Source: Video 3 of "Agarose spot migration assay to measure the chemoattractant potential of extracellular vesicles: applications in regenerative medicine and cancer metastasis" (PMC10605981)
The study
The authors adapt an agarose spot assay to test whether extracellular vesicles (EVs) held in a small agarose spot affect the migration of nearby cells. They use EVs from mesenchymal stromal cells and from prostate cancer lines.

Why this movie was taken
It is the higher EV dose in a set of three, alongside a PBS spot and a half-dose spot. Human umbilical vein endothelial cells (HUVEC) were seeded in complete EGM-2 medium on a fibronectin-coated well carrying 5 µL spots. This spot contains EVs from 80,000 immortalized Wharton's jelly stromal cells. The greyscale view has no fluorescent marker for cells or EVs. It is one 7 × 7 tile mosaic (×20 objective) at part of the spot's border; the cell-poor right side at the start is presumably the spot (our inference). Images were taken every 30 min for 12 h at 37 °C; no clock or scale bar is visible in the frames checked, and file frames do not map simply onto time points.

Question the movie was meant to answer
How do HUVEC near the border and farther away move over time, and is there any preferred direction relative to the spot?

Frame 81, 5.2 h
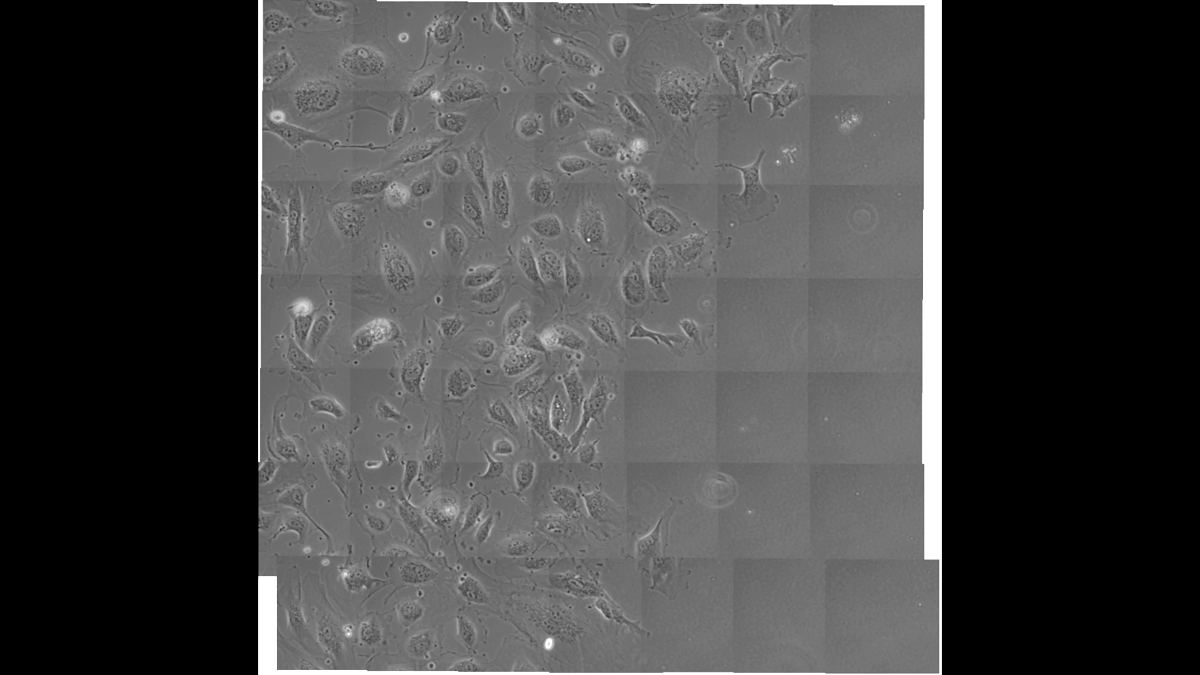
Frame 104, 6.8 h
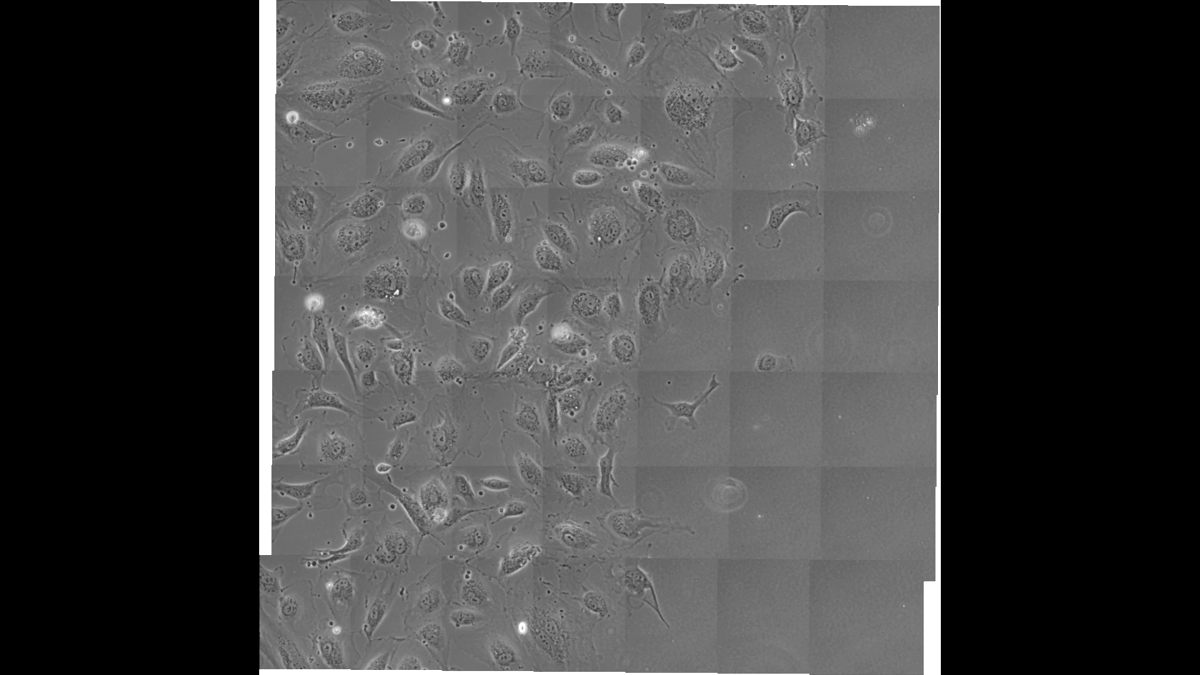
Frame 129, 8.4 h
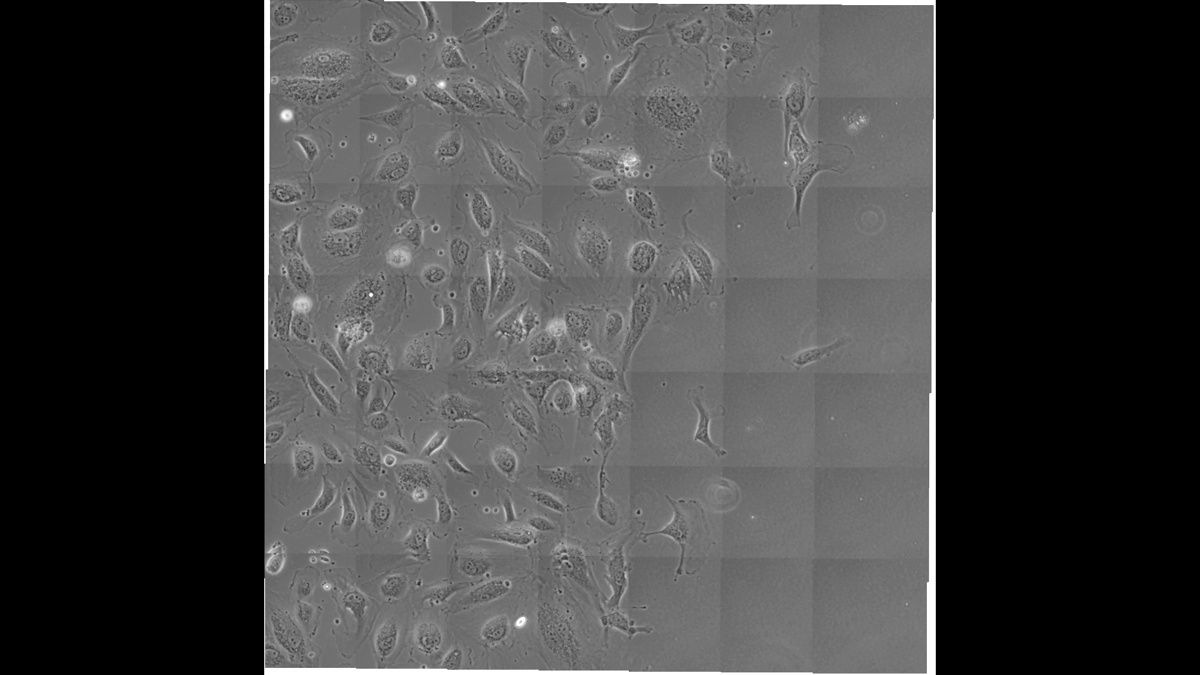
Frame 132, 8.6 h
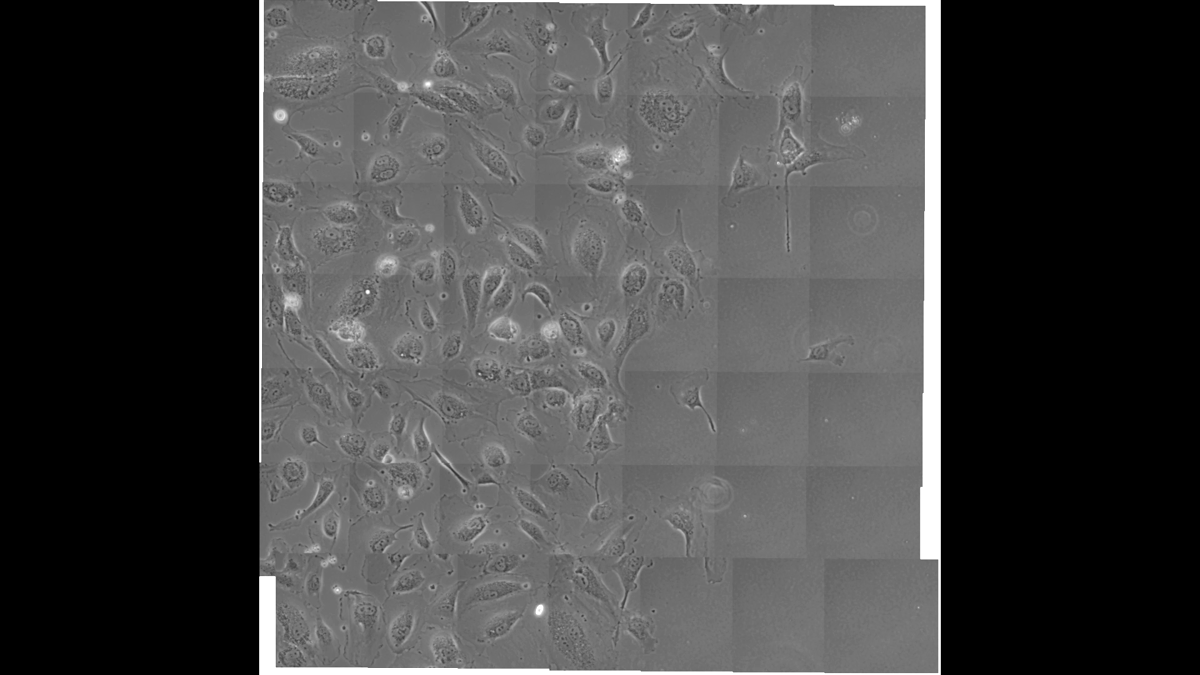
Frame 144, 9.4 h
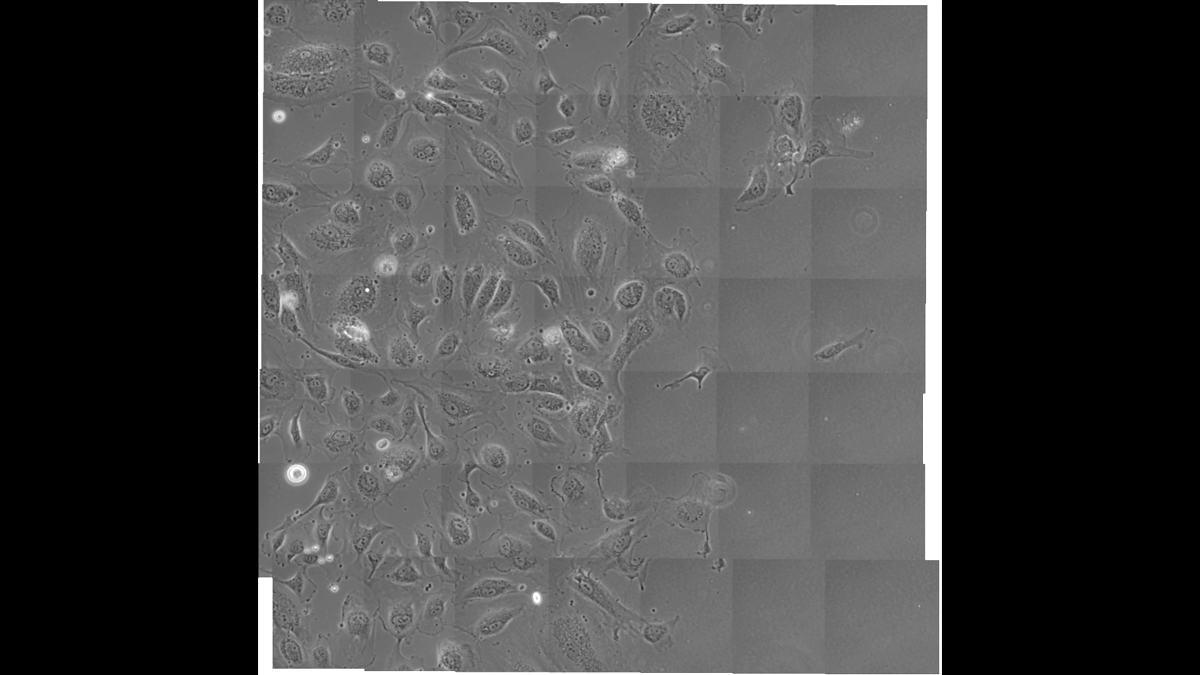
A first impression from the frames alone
An unspread phase-bright body travels several of its own diameters, then stops on the large flat cell. The body stays round, bright and slightly out of focus, with no lamella of its own that I can see. Between about 5 and 9.6 h it still shifts roughly four of its own diameters along the border direction. It then overlaps the edge of the large flat cell and stays there to the end. Neighbouring cells move in other directions, so mosaic drift is a poor explanation. It is probably a poorly attached or dying cell riding on the upper surfaces of spread cells, moved by dorsal actin flow or handed from cell to cell. It could instead be a live cell crawling over its neighbours. Endothelial cells are known to move bound beads and leukocytes on their surface, but hours-long carriage of a whole cell would add false tracks to a migration assay. The notes followed other bright cells but not this path.

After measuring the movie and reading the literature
Round cell travels, then stops at a neighbour
In a dish of blood-vessel cells, one round, unspread cell moved nearly four of its own widths in about five hours without changing shape and stopped beside the nucleus of a large flat cell; living neighbours may have carried or pushed it, but this movie cannot prove how it moved.

One round, phase-bright body behind the EV-spot border travels and then stops, as the first reader saw. The tests that could show why (z-stacks, viability and membrane dyes, inhibitors) cannot be run on these files, so the cause stays inferred.

Among 26 real time points, registered on fixed debris, the body moves 90 px net from about 5 to 9.6 h: 3.9 of its 23 px diameters, on a nearly straight path along the border. It stays round with no visible lamella. Tile seams shift only about 4 px, so stitching is not the cause.

The distance to the flat granular cell's nucleus falls from 80 to 17 px, and 10 of 10 steps point toward that nucleus. Yet 9 of 10 also fit a fixed direction along the border, so homing is not established. After docking, the body moves only 13 px while the flat cell's nucleus moves 45 px away, and the separation grows to 37 px. It remains at the cell's edge but is not carried along with that cell.

The first reader missed a small spread cell close behind. From tp12 to tp17 the two move almost together, (-8,+35) and (-7,+42) px; from tp17 to tp20 the body goes on without it. This fits carriage or pushing by the small cell, then by the flat cell, but it is a single event and overall step correlation is uninformative. Body B, the one other body I compared with a carrier, stays 16-23 px from the same migrating cell at 7 of 7 sampled points.

Travel of bright bodies is not specific to this EV dose: 7 of 12 tracks here, 3 of 8 in the half-dose movie and 1 of 3 in the PBS movie moved two or more diameters net (some are fragments or may be dividing cells). One half-dose body has no visible carrier, which speaks for loose drift or self-movement in some cases.

I give neighbour-driven movement 0.6, self-crawling 0.25 and loose drift 0.1. That the body is dying, or lies on top of cells, is untested.

The paper does not mention such bodies and its HUVEC figures leave them unlabelled. Whether they entered its hand tracking is unknown. The principle is known: epithelial arms move apoptotic cells (PMC13522565), surface-bound beads travel toward the nucleus (PMC5299216), and HUVEC wrap 15 µm spheres (PMC7671188). What is left is one HUVEC example, of modest interest.

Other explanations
1. Live cell crawling with thin unseen adhesions, about 0.25. For: straight course along a fixed direction and motile HUVEC around it. Against: no lamella or elongation, near-constant diameter. One phase plane cannot exclude it.

2. Loose body drifting in medium, about 0.1. For: in the half-dose movie a ring-like body travels with no visible carrier (cells are defocused there). Against: step correlations with five other tracked bright spots are -0.54 to 0.40 with no common direction (crude peak-following; at least one track probably hopped between bodies).

3. Mosaic drift or stitching, below 0.02: debris and seams fixed.

4. Different bodies appearing in turn, about 0.03 for tp10-20 (steps about one diameter or less, one body present at every point); about 0.15 for joining tp0-9 to tp10 and about 0.1 for tp23-25.

5. Beginning of uptake by the flat cell: a compatible endpoint, not shown. The body remains a separate bright disc at tp25, and the nucleus has moved away from it.

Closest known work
Nearest opened: PMC13522565 (passages; it summarises Hoijman et al. 2021 Nature, which I did not open). Zebrafish epithelial arms push apoptotic cells through tissue, without target motility, before engulfment. Same: cell-sized targets moved by non-professional phagocytes. Differs: embryo, identified apoptotic targets, mechanism demonstrated.

PMC5299216 (opened): small objects bound near the cell edge are carried on the surface to the nucleus by retrograde actin flow; 1 µm beads on fibroblasts. Differs: size, hours-long duration, and here no proof of surface position.

PMC7671188 (opened): HUVEC form actin cups around 15 µm microspheres in about 2-4 h. Differs: uptake; long lateral travel is not described in the passages read.

PMC5712531 (abstract only): states endothelial cells can engulf apoptotic cells.

Left as new: one HUVEC example of a rounded cell travelling about 4 diameters to a flat cell. My searches showed no HUVEC or migration-assay example among titles and openings.

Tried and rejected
Drift and stitching: rejected. Common flow: no consistent correlation. Pure towing by the trailing cell for the whole path: not supported, but correlation over ten steps is uninformative. Homing to the flat nucleus: 10 of 10 steps fit, but a fixed straight course fits 9 of 10, so homing is not established; after docking the separation grew to 37 px. EV-specificity: not supported, since bright bodies travel in the PBS and half-dose movies too. The automatic tracker broke this path (tp1-9 and tp13-19); the later fragment had directness 0.93. Blob-following of the debris cluster hopped (14 px) and was not used for precision. Micrometre speeds not used: scale uncertain.

